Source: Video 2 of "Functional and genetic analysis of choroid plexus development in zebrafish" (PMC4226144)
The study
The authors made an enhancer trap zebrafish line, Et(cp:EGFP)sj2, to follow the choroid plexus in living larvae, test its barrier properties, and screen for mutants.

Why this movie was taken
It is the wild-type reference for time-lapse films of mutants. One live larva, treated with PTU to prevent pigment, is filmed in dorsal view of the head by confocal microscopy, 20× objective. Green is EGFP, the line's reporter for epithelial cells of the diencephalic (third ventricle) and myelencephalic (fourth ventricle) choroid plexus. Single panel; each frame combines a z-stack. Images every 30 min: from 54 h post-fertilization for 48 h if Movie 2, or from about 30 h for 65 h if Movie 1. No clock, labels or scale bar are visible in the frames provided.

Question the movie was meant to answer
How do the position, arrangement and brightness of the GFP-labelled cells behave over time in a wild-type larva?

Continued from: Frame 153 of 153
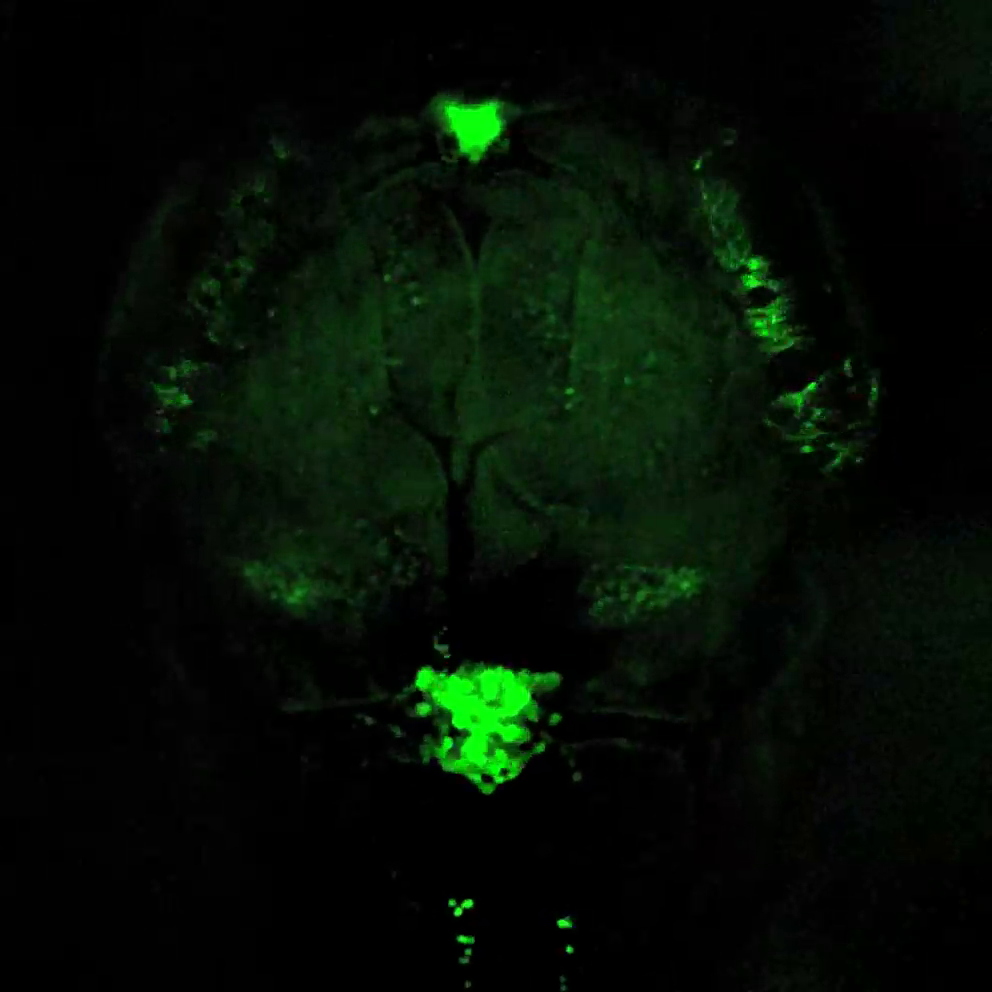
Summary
The choroid plexus epithelium secretes cerebrospinal fluid and limits passage from blood into the ventricles; EGFP marks its cells, but not secretion or barrier function. The film holds 97 different images, which matches 48 h at 30 min intervals from 54 h post-fertilization (Movie 2); the other frames are repeats.

The hindbrain plexus begins as loose, dim cells along the midline. By frame 53 (about 70.5 h) they form a brighter wedge with side arms; the cell field has shrunk by about a third in each direction, fastest in the first 6 h. Known cells keep their order, so neighbours probably stay linked as they converge. The front then rounds up, and by frame 99 (85 h) its gaps have largely filled. The sheet tightens again between frames 104 and 109 (about 86.5–88 h), losing about a fifth of its width and a tenth of its length, then largely keeps its form to the end (102 h). Meanwhile a front midline cluster, probably diencephalic plexus with pineal cells behind it, gains a bright, compact core. Much of the shared displacement is carriage by the head.

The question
The movie answers this partly, most clearly for arrangement. Hindbrain plexus cells gather from a loose field (frame 1) into a tapering wedge (frame 53), then a dense, domed sheet (frames 99–153), with a quick late narrowing at 104–109. This fits the coalescence at the midline, finished by 4 days, reported in another zebrafish line [PMC2528000]. Position along the head shifts mostly with the brain; movement toward the midline is the cells' own rearrangement, at least in frames 19–53, when the head is nearly still. Brightness rises cell by cell, clearly from about frames 19–34, far more than the midbrain background. After about frame 85 near-saturation hides most further change, though the front core keeps enlarging. The front cluster brightens without travelling far, but its identity is unproven. One larva, without membrane labels, cannot show cell exchanges, divisions or normal variation.

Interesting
The late tightening takes about 1.5 h and is then held. It could be active junctional contraction, or a response of the thin ventricular roof to pressure or tilt. Specks, probably loose cells or debris in the fluid, first appear just ahead of the plexus during it (frame 105) and flare on and off to the end, which hints at a disturbed ventricle. In the larva of Movie 1 the plexus narrows slowly over many hours without such a step, so the step may be peculiar to this larva. I am confident of the narrowing, unsure of its cause. Faster three-dimensional imaging with membrane and myosin reporters, plus myosin inhibition or ventricle drainage, would separate these.

Other cells carry EGFP: two patches ahead of the plexus, clear by frame 72, and paired groups of spots behind it. The enhancer may also act in cerebellar cells and in neurons or sensory cells. Their presence is clear, their identity a guess. In Movie 1 a ring of labelled cells stands at the front midline from 30 h, before a separate bright mass forms ahead of it; the ring is probably the pineal organ. Neuronal, cerebellar, hair-cell and pineal markers would test these.

A small dark hole ringed by labelled cells persists at the hindbrain plexus's rear tip (frames 53–153). It might be a vessel passage, an unlabelled cell (not all plexus cells express the reporter in another line [PMC2528000]) or an anchoring point. I am fairly sure it persists, but not of its nature. Vascular, membrane and cilia markers, then ablation of the ring, would test these.

